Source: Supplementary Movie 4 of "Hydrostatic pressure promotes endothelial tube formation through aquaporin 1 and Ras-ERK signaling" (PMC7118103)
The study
The authors expose cultured human umbilical vein endothelial cells (HUVECs) to a raised hydrostatic pressure (+50 mmHg, chosen to match the average rise in blood pressure during exercise) and test how the cells sense it and respond, including whether water movement through the membrane channel aquaporin 1 is involved.

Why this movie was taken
It is the solvent control, with pressure, for a set of movies using the aquaporin blocker mercuric chloride (HgCl2). Here the cells receive only ethanol, the solvent for HgCl2, and no blocker. Companion movies show ethanol without pressure, and HgCl2 with and without pressure. Highly confluent HUVECs on a gelatin-coated glass-bottom dish, in serum-free medium, are filmed inside a pressure chamber. Single panel, phase contrast, no fluorescent marker. The printed clock runs from -60 to 600 sec, one frame every 15 s; filming starts 1 min before pressure is applied. Scale bar 50 µm.

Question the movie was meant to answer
With solvent alone, does the shape or area of the cells change after pressure is applied, and if so, when and how?

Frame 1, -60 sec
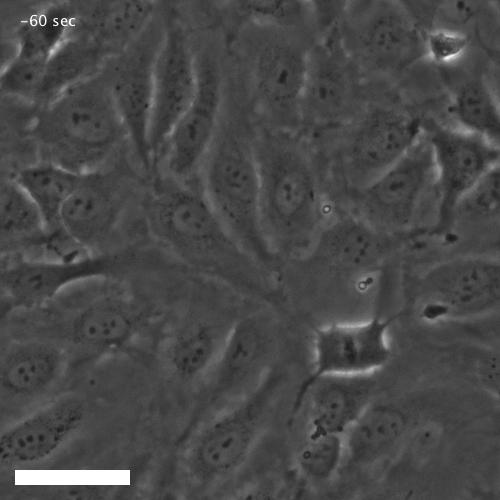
These HUVECs form a confluent endothelial sheet, the kind of lining that separates blood from tissue. Each cell is held flat by adhesion to the gelatin and to its neighbours, working against the inward pull of its actomyosin cortex. Its volume depends on water crossing the membrane, partly through aquaporin 1, as osmotic and hydrostatic forces balance. A uniform +50 mmHg should barely compress a water-filled cell, so any prompt change of shape or area would probably mean that water has left or that the cortex has contracted. Because these cells receive only ethanol, their aquaporins should remain unblocked, and this minute before pressure gives the baseline.

The sheet is well spread: most cells are so thin that their oval nuclei and dark nucleoli show clearly, while bright phase halos mark the thicker edges of some elongated cells. Two cells differ. One, near the edge of the view, is a compact, granular, strongly refractile body about 15 µm across, so it stands tall and is poorly spread. The other has drawn in its body but stays tethered to the surroundings by thin processes, probably retraction fibres, and a dense bar crosses its middle with no visible nuclear outline. This is most likely a metaphase plate, so the cell may divide during filming, and its shape changes should not be credited to pressure by default.

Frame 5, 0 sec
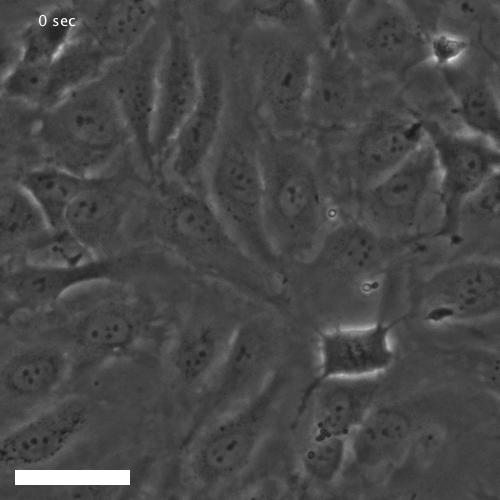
The mitotic cell has entered anaphase. The single dense bar of chromosomes loosens by about -30 sec, and by 0 sec it has become two ragged, roughly parallel bands about 5–6 µm apart. This supports the earlier reading of a metaphase plate. Underneath, separase has probably cut the cohesin that held sister chromatids together, letting shortening kinetochore microtubules pull them toward opposite poles. The cell outline has barely changed and no furrow is visible, so spindle elongation and the actomyosin ring of cytokinesis have yet to reshape the cell, and its thin processes still tether it to the sheet. Because separation began before pressure was applied, the division was not triggered by pressure.

The interphase neighbours keep their spread shapes, borders and flat nuclei; the whole field shifts together by about 2 µm, which is stage drift rather than migration. One small movement remains after that drift is allowed for: a dark granule beside the tail of a narrow, dark cell creeps nearly 1 µm toward its cell body, so slow edge movement is already under way in ethanol before pressure. The rest of the baseline is steady. Any furrowing that follows in the dividing cell should be set apart from a pressure response.

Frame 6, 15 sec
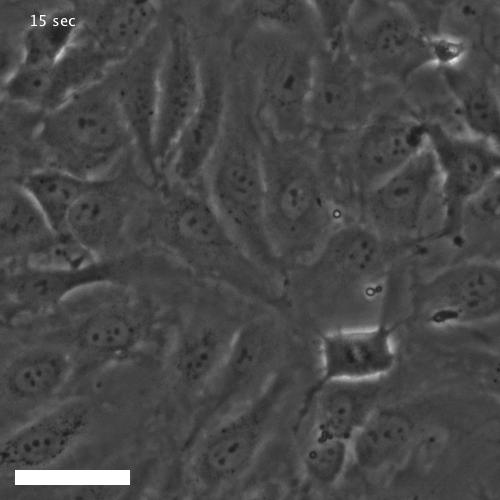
In the dividing cell, anaphase continues: the two sister chromatid sets are now more compact and stand clearly apart, with a paler zone between them that is probably the spindle midzone. The gap has widened by about 2 µm since 0 sec, so the spindle motors and shortening kinetochore microtubules evidently keep working through the first seconds of pressure. The cell's outline, corners and tethers hold, with no furrow, so the contractile ring has not yet narrowed it.

Most interphase neighbours keep their outlines and spread area. The compact, refractile cell may be starting to change: the halo on its side facing the sheet weakens, a bright spot appears inside it, and the margin running from it into the sheet brightens. However, focus and stage position jump slightly as pressure comes on, probably because the glass flexes, and that alone could alter halos. An immediate elastic squeeze is therefore not evident, as expected for water-filled cells under uniform pressure. Loss of water through aquaporin 1 or cortical contraction, if either occurs, has not visibly altered the area of the flat cells within 15 s, though a small change in height could escape this view.

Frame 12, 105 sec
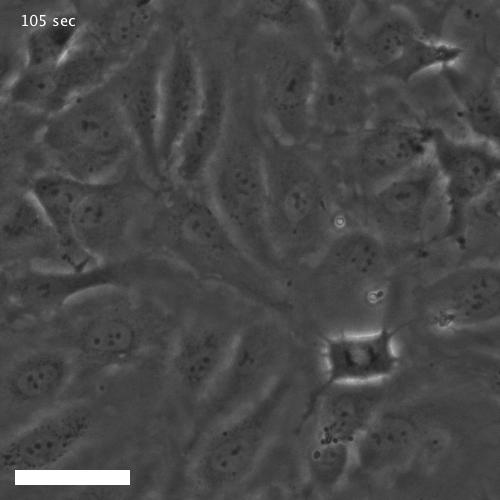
Two interphase cells change shape in the first minutes of pressure. The compact, refractile cell flattens: by about 60 s, while the rest of the sheet is still in focus, it has lost roughly a third of its bright halo and its dark area has nearly doubled, because a strip of cytoplasm beside it has darkened along an outline that was already faintly visible. It may be spreading into that strip, or a thin lamella there may be drawing back and thickening. Next to the dark, narrow cell, a flat cell pulls one pointed corner toward its nucleus: the corner's edge moves from about 16–17 to about 12 µm from the nucleolus, leaving a pale wedge and a darker patch of cytoplasm. Cortical actomyosin contraction, perhaps with water loss, would explain that retraction, but neither is reported here. The start close to pressure is suggestive, not proof of cause. Most other flat cells keep their borders, and general focus drift after about 75 s fades nuclei and nucleoli.

The dividing cell carries anaphase further. Its chromatid sets move from about 8 to 11 µm apart between 15 and 105 s, about 2 µm/min, an ordinary pace for mammalian anaphase. The paler midzone broadens, so spindle elongation (anaphase B) is probably adding to kinetochore-fibre shortening. The long sides stay nearly straight and no furrow has drawn in.

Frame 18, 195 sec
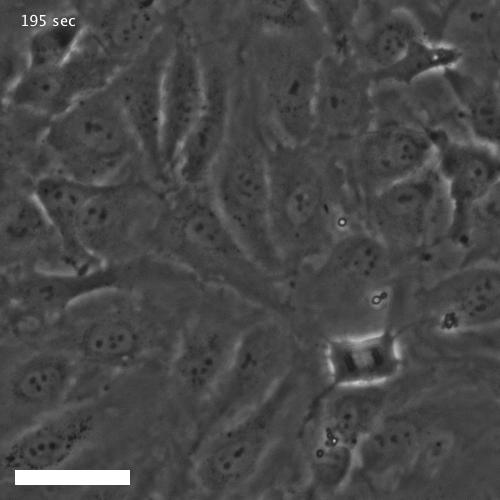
The dividing cell is passing from late anaphase toward cytokinesis. Its two chromatid sets, now compact parallel bars, move only another micrometre or two apart over these 90 s, slower than before, so chromosome segregation is probably nearing its end. Over the last half minute or so the membrane on one long side begins to dip inward beside the midzone, while the opposite side stays nearly straight. This is most likely the first sign of a furrow: midzone and astral microtubules activate RhoA at the equatorial cortex, which assembles and contracts an actomyosin ring. One-sided ingression may reflect uneven anchorage here. The timing fits the division programme, so it need not be a pressure response.

When focus is restored at about 165 s, nuclei and nucleoli sharpen together, but the two changed cells do not go back, so their changes are real. The formerly compact cell is now a dark spindle with a sharp margin. The flat cell's drawn-in corner has reached about 11 µm from its nucleolus, some 5–6 µm closer than before pressure, and has stopped moving, so its retraction took roughly the first 2.5 min. The tail granule of the dark neighbour keeps creeping at about 1 µm/min, the pace it had in the baseline, which argues that this movement is ordinary motility. Elsewhere the sheet keeps its borders and area.

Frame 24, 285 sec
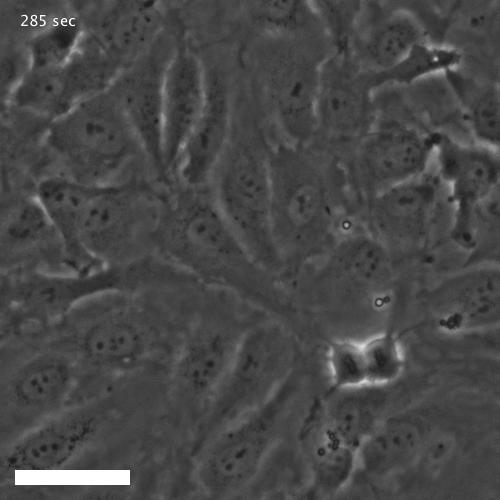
The dividing cell is now in cytokinesis. The notch beside the midzone deepens steadily into a sharp V, and over roughly the last half minute a shallower dent appears on the opposite side. This supports the earlier furrow reading: myosin II is probably tightening an actin ring at the equator, unevenly because adhesion or ring assembly differs between the two sides. The waist narrows from about 12 to 10 µm between the inner edges of the halos, while the poles and tethers hold their positions, so contraction is confined to the equator rather than shrinking the whole cell. The chromatid sets separate by only about another micrometre, as segregation nears its end.

Most interphase cells keep their outlines, nuclei and contacts nearly 5 min into pressure. The flat cell's retracted corner stays where it was, but the pale wedge it left becomes brighter and sharper, so the neighbouring margin has probably thickened or the wedge has thinned further. The dark, narrow cell beside it continues to shorten its tail at the same slow pace, and the tail's blunt end now shows a bright rim. These local changes do not make a sheet-wide loss of area, and their link to pressure is unproven.

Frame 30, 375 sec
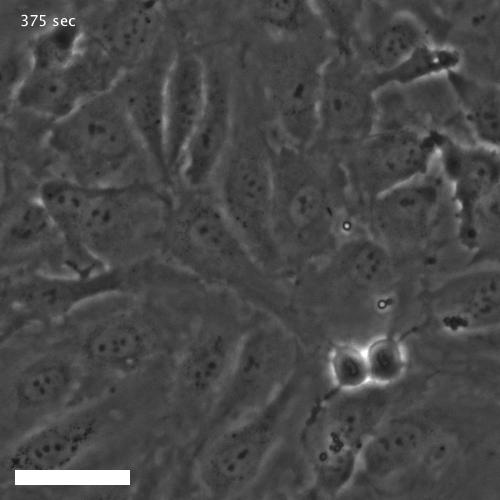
The dividing cell is closing its cleavage furrow, now from both sides, in its fastest phase of constriction so far. The notch that led deepens further, and the once shallow dent opposite becomes a clear cleft, so the waist narrows from about 10 to about 4 µm, roughly 4 µm/min, though merging phase halos blur its exact width. The actomyosin ring is probably constricting, and the weaker side has caught up enough to show that the ring acts around the equator despite its uneven start. Each daughter half becomes rounder, most clearly the one that bulges past the furrow, as cytoplasm is probably displaced poleward under cortical tension. The chromatin masses lose their crisp bar shape, perhaps as telophase decondensation begins. Tethers still anchor both poles, and separation is not complete.

The interphase cells keep their contacts and spread area at over 6 min of pressure. The flat cell's corner holds its retracted position and the tail of its dark neighbour creeps only another 1–2 µm; the sheet as a whole does not contract.

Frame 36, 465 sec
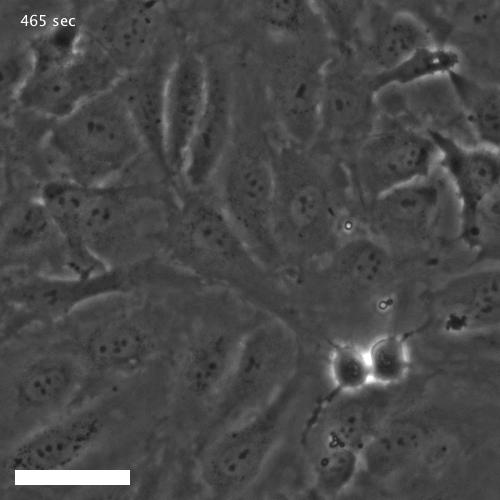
The dividing cell has nearly finished constricting, and the ring slows. Its two halves are joined by a waist of roughly 3 µm, down from about 4 µm, with the exact width hidden by the halo. The actomyosin ring is probably compacting midzone microtubules into an intercellular bridge, but abscission is not visible. The daughters' centres move 1–2 µm apart, and one becomes nearly round. The chromatin now looks diffuse and granular, consistent with telophase decondensation. Tethers still anchor both poles.

Among the interphase cells, most nuclei and borders hold. Beside the flat cell that drew in its corner, the dark, narrow cell narrows a little more, its jagged margin smooths into an arc, and the pale strip beside it widens. Thin dark strands near neighbouring cells also stand out more. Cortical contraction, perhaps with water loss through aquaporin 1, could draw these margins in, but ordinary motility is as likely: this cell's tail has been creeping since before pressure at an unchanged pace, and a small refocus at about 435 s sharpens every edge. The changes remain local, without sheet-wide shrinkage.

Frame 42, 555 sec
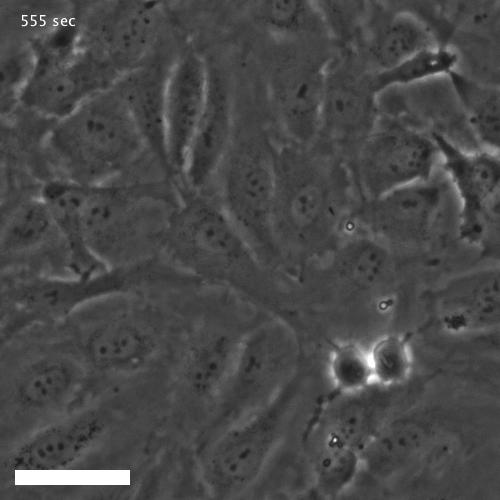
The dividing cell is moving from ring constriction to the slower bridge stage of cytokinesis. Its waist narrows only from roughly 3–4 to 2–3 µm, near what the halo lets me measure, while the daughters' centres move about 1 µm farther apart. The ring is probably near full closure around packed midzone microtubules, and the midbody and ESCRT machinery would normally cut that bridge much later; no abscission is visible. One daughter now shows a paler, oblique curved band within its dark body, perhaps reorganizing telophase chromatin, though a surface fold could look similar. Tethers persist at both poles.

Beside the pale strip, the dark cell's smooth margin turns knobbly and its lower end becomes more irregular. This looks like continued retraction, with membrane bunching between remaining adhesions, probably from actomyosin tension; water loss cannot be judged from this view. Elsewhere nuclei, contacts and spread area hold, so after more than 9 min the interphase response remains local, and its link to pressure needs the no-pressure control.

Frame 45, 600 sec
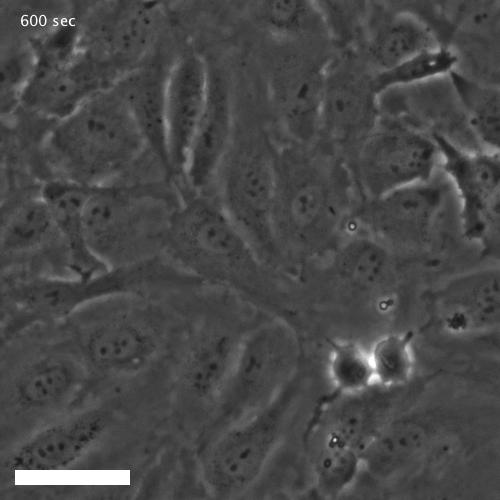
The daughters are settling into the bridge stage of cytokinesis. Their waist changes little, at about 2 µm between the halos, consistent with a nearly closed ring packed around midzone microtubules. Abscission is not visible. The pale oblique band in one daughter persists, so it is not momentary flicker, but phase contrast cannot distinguish telophase chromatin from a surface fold. The tether at that daughter's outer pole gradually becomes thicker and darker near the cell body. Cytoplasm may be flowing into a retraction fibre as an early step toward respreading, although a small tilt or focus change could look similar; the cell has not yet flattened.

The dark neighbour keeps its scalloped side margin and pale strip, but its tail has not stopped: the granule there still creeps toward the cell body and the blunt end follows. It has now moved about 11 µm in 11 min, at a nearly constant pace that began before pressure, so this retraction is probably ordinary motility. Across the rest of the sheet, nuclei, borders and spread area hold. In ethanol, 10 min of pressure therefore brings no evident sheet-wide contraction. The only clear shape changes that began near pressure onset are the flattening of the compact cell and the drawing-in of one flat cell's corner, both early and local, and their cause is uncertain.

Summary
These HUVECs form a confluent sheet in which adhesion to gelatin and neighbours balances actomyosin tension, while water exchange, partly through aquaporin 1, helps set cell volume. During the baseline minute the interphase cells almost hold their shape. One mitotic cell has a metaphase plate at -60 s and is in anaphase by 0 s, so its division starts before pressure. Under pressure its chromatid sets keep separating, at about 2 µm/min at first. A one-sided furrow appears at about 165–195 s and becomes two-sided by 285 s; the waist narrows fastest between 285 and 375 s, from about 10 to 4 µm. By 600 s two rounded, still tethered daughters share a waist of about 2 µm, without visible abscission. Spindle and contractile ring therefore work under ethanol and pressure.

Most flat interphase cells keep their nuclei, contacts and area. In one neighbourhood three cells change. A compact, refractile cell flattens into a dark spindle, mostly by 60–165 s. A flat cell draws one corner 5–6 µm toward its nucleus by about 150 s and then stops. A dark, narrow cell shortens its tail at about 1 µm/min throughout, starting before pressure.

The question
The movie answers this partly. No flat cell clearly changes within 15 s, and there is no sheet-wide loss of area: motion across the sheet shows no net convergence, with changes well below 1% per minute before or after pressure. That does not exclude single cells shrinking while neighbours expand. Two local changes start close to pressure onset, the flattening and the corner retraction, and both survive the return of focus at 165 s. The tail retraction does not speed up with pressure. Contraction, perhaps with water loss, is plausible for the corner. However, the companion ethanol movie without pressure also shows a tapered cell withdrawing its tail and becoming blunt, and typical edge motion there is the same, about 0.1 µm/min. One field per condition and one minute of baseline therefore cannot assign these events to pressure or aquaporin 1. In both mercury companions typical motion is only about 0.03 µm/min, with or without pressure, so mercury quiets the cells generally and is not a clean test of water flow. Traced outlines of many cells are needed, and the dividing cell should be excluded.

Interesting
1. The compact, refractile cell loses about a third of its halo and nearly doubles its dark area within the first minute of pressure, then becomes a spindle roughly 35 µm long. It may be spreading, or a thin lamella may have retracted into a thicker strip. I am fairly sure the change is real, but unsure of its mechanism and cause. Membrane-labelled confocal stacks, with and without pressure or blebbistatin, would separate these.

2. One flat cell's corner retracts for about 2.5 min from pressure onset and then stops, while the tail next to it creeps at constant speed. A brief pulse of contraction and steady motility may coexist in touching cells. Confidence is low, from one event. Myosin II imaging and traction microscopy across many pressure steps, with sham steps, would test whether such pulses follow onset.

3. The furrow starts on one side and catches up, while the poles stay tethered. Uneven anchorage may bias the ring; in the worm zygote, unilateral furrowing instead depends on anillin limiting RhoA effectors (PMC12013513). The asymmetry is clear; its cause is a guess. Imaging myosin II, anillin and adhesions on micropatterns, with and without pressure, would test it.

